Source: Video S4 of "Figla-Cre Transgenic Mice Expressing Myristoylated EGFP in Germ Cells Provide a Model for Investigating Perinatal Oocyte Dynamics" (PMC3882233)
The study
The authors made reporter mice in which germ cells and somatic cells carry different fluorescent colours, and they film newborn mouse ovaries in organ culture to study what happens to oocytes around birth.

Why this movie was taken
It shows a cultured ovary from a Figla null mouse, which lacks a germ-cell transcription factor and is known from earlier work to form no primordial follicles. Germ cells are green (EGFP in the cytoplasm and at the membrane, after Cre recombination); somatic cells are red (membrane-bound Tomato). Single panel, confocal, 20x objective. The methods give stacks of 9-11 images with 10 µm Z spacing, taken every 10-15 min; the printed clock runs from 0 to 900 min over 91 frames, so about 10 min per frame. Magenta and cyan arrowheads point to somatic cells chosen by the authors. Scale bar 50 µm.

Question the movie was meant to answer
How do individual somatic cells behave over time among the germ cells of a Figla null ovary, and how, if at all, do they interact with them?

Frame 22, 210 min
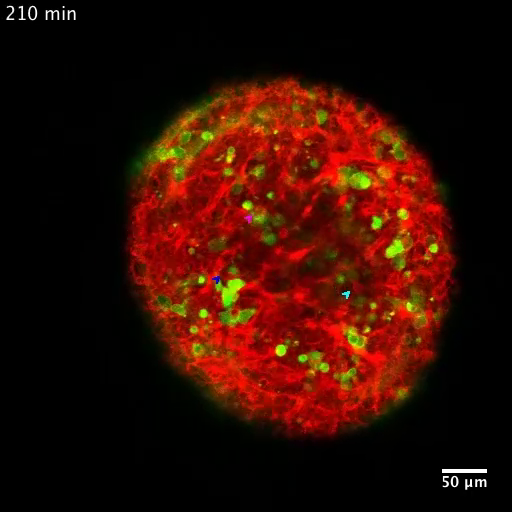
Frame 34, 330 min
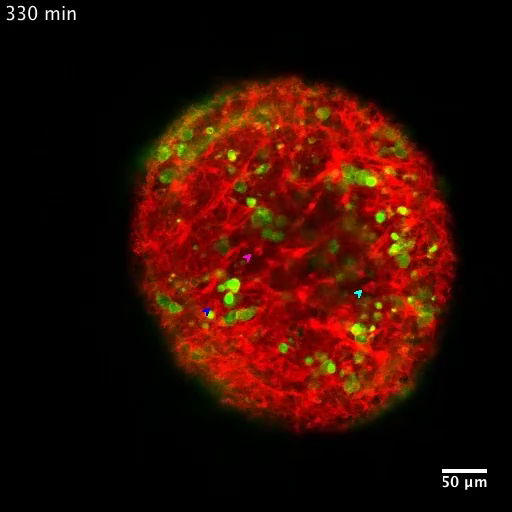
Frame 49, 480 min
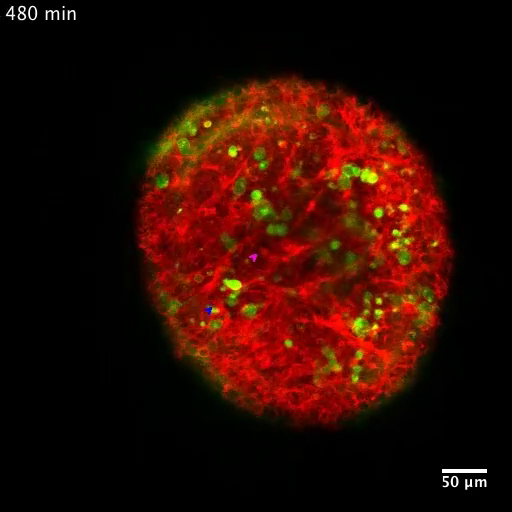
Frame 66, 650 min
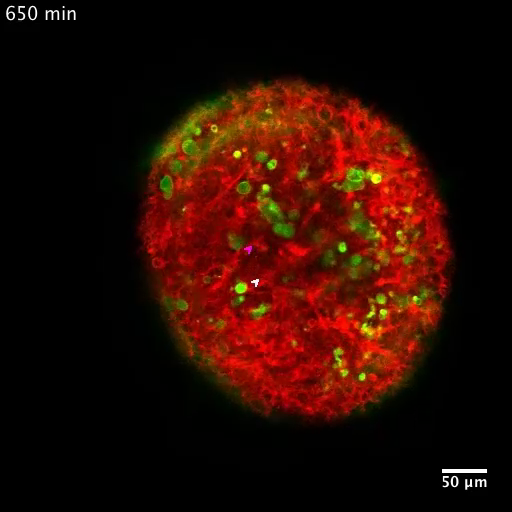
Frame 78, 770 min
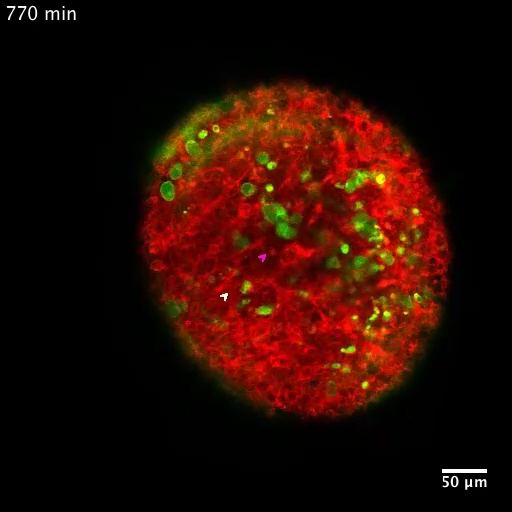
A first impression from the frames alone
The marked somatic cells behave more like patrolling phagocytes than settling pregranulosa cells. The marked cells crawl alone through a mostly fixed stroma, reverse, pause at germ cells or debris, and leave. The third cell goes from the living cluster to a dual-marker body that later fades. The fourth approaches an oocyte over many frames, crosses it and departs as it breaks up. The magenta-marked cell shuttles between sites. In this reporter every unrecombined cell carries Tomato, so the label cannot tell pregranulosa cells from macrophages or other migratory cells. Neonatal ovaries are known to contain macrophages. If the marked cells are immune cells, their failure to enclose oocytes says little about FIGLA or follicle assembly. This is inference: identity is unmarked, the cells were chosen by the authors, and no cargo is seen leaving.

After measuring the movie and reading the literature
Roaming scavenger-like cells in a mutant newborn ovary
In one cultured newborn mouse ovary that is losing its egg cells, four cells picked by the authors crawl about and pass dying egg cells, two of which faded around a visit; the authors already call these cells phagocytes, probably macrophages, but neither the movie nor their live imaging proves it.

The claim is that the marked cells in a Figla null ovary act like patrolling phagocytes rather than settling pregranulosa cells. What it most needs cannot be run here: a live identity marker, and sight of engulfment or cargo. What could be run, whether visits go with loss of germ cell signal, came out against it when pooled. Across 40 visited windows, 12% lost over 40% of their green, the same as in 682 unvisited windows, and the arrows were no closer to green bodies than shifted copies of their own tracks. With four tracks in crowded tissue the test is weak, but it gives no support.

What is seen is roaming. All 4 of 4 arrow-marked cells travel 126-220 µm at 16-26 µm/h, while nearby tissue drifts 2-11 µm. They pause, and none settles around an oocyte in the frames I viewed. Magenta clearly reverses; white runs nearly straight. The ovary itself shrinks by about 19% in area.

Two of the four have a convincing partner. The blue-marked cell stays 7-13 µm from a small green body that loses most of its signal; the white-marked cell reaches a round bright body, crosses it and leaves as it breaks up. The file labelled Video S1 turned out to be the same ovary, 73 frames out of step and without arrows. It shows the white target's green halved between frames 73 and 81, a loss larger than that of about nine in ten other bodies. So the loss is real. The cause is untested: that body was already a remnant of a cluster fragmenting since about frame 42. Bodies passed by magenta and cyan mostly kept their green.

Macrophages remain the best reading, at about 70%, mainly from the paper's fixed tissue, where F4/80-positive cells engulf oocytes in null ovaries (Fig 6C). Motile pregranulosa cells or a mixture are not excluded.

The reading is the authors' own. The movie's legend is 'Phagocytes observed in a Figla null ovary'; the text calls the cells macrophage-like, says their presence could not be confirmed live, and reports no change in oocyte loss in Csf1op/op mice, where macrophages fell only modestly. That tests oocyte loss, not these cells' motion. The pregranulosa defect is argued from electron microscopy, so the follicle-assembly warning does not undercut their claim. Later work names oocytes themselves as debris eaters.

Nothing biological is left as new. A practical note: the S1 and S3 files appear swapped, so the S1 file should not serve as a normal control. Score: low.

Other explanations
- Motile pregranulosa or other mesenchymal cells: about 15%. For: Tomato cannot separate them; the paper's conclusion says identities remain elusive; visits cause no measurable excess loss. Against: no settling or enclosure seen; F4/80+ cells present in such ovaries.
- Mixture of cell types: about 15%. For: straightness from 0.28 to 0.87; cyan and magenta pass bodies that persist. Against: similar speeds.
- Incidental visits to germ cells that were dying anyway (independent of cell identity): not excluded and favoured for cause by; white's target was already a fragment, and caspase inhibitors reduce loss in null ovaries (Fig 5).
- Arrow placement: arrows sit still then jump, and might switch cells or depth. Not excluded for single steps. It cannot create the white target's dimming, seen without arrows.
- Focus or bleaching: mean red falls smoothly from 130 to 99, unlike a one-body drop over 4-8 frames; depth movement is unlikely but not fully excluded, because the S1 file only looks like a projection.

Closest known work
Nearest: PMC3882233 (the source, opened). Same cells and same reading, plus F4/80 staining and Csf1op/op. Left as new: only my track numbers and the null visit test from one ovary, not a biological finding.
- PMC12796176 (opened at passages): 4D imaging of mTmG mouse ovaries; surviving oocytes engulf oocyte debris. Same: debris clearance seen live. Differs: the eater is an oocyte.
- PMC11319434 (opened at passages): review; macrophages seed the fetal mouse ovary; their role in removing apoptotic germ cells is not tested. No live tracks.
- PMC9810109 (opened at passages): two resident ovarian macrophage populations, partly embryonic in origin. Presence only.
- PMC7443898 (search listing only): pregranulosa lineages, relevant to the rival.

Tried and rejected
Drift as the source of motion (rejected for 4 of 4). Arrow overlap as the source of the white target's dimming (rejected). Bleaching (smooth). Excess green loss at visited bodies (not found, 12% vs 12%). Excess nearness to green bodies (not above shifted tracks; the test is weak with 4 tracks and crowded bodies). The same follower does detect the two visible losses (blue 0.53, white 0.51-0.53), so the pooled null is not blindness, though two low blue values (0.30, 0.14) were not checked by eye and may be target swaps. Segmenting red cell bodies was not done, as red is near-uniform at the arrow tips. S1 as a normal control: rejected, same ovary. Six searches found no live-identified macrophages clearing perinatal oocytes; titles and abstracts only.

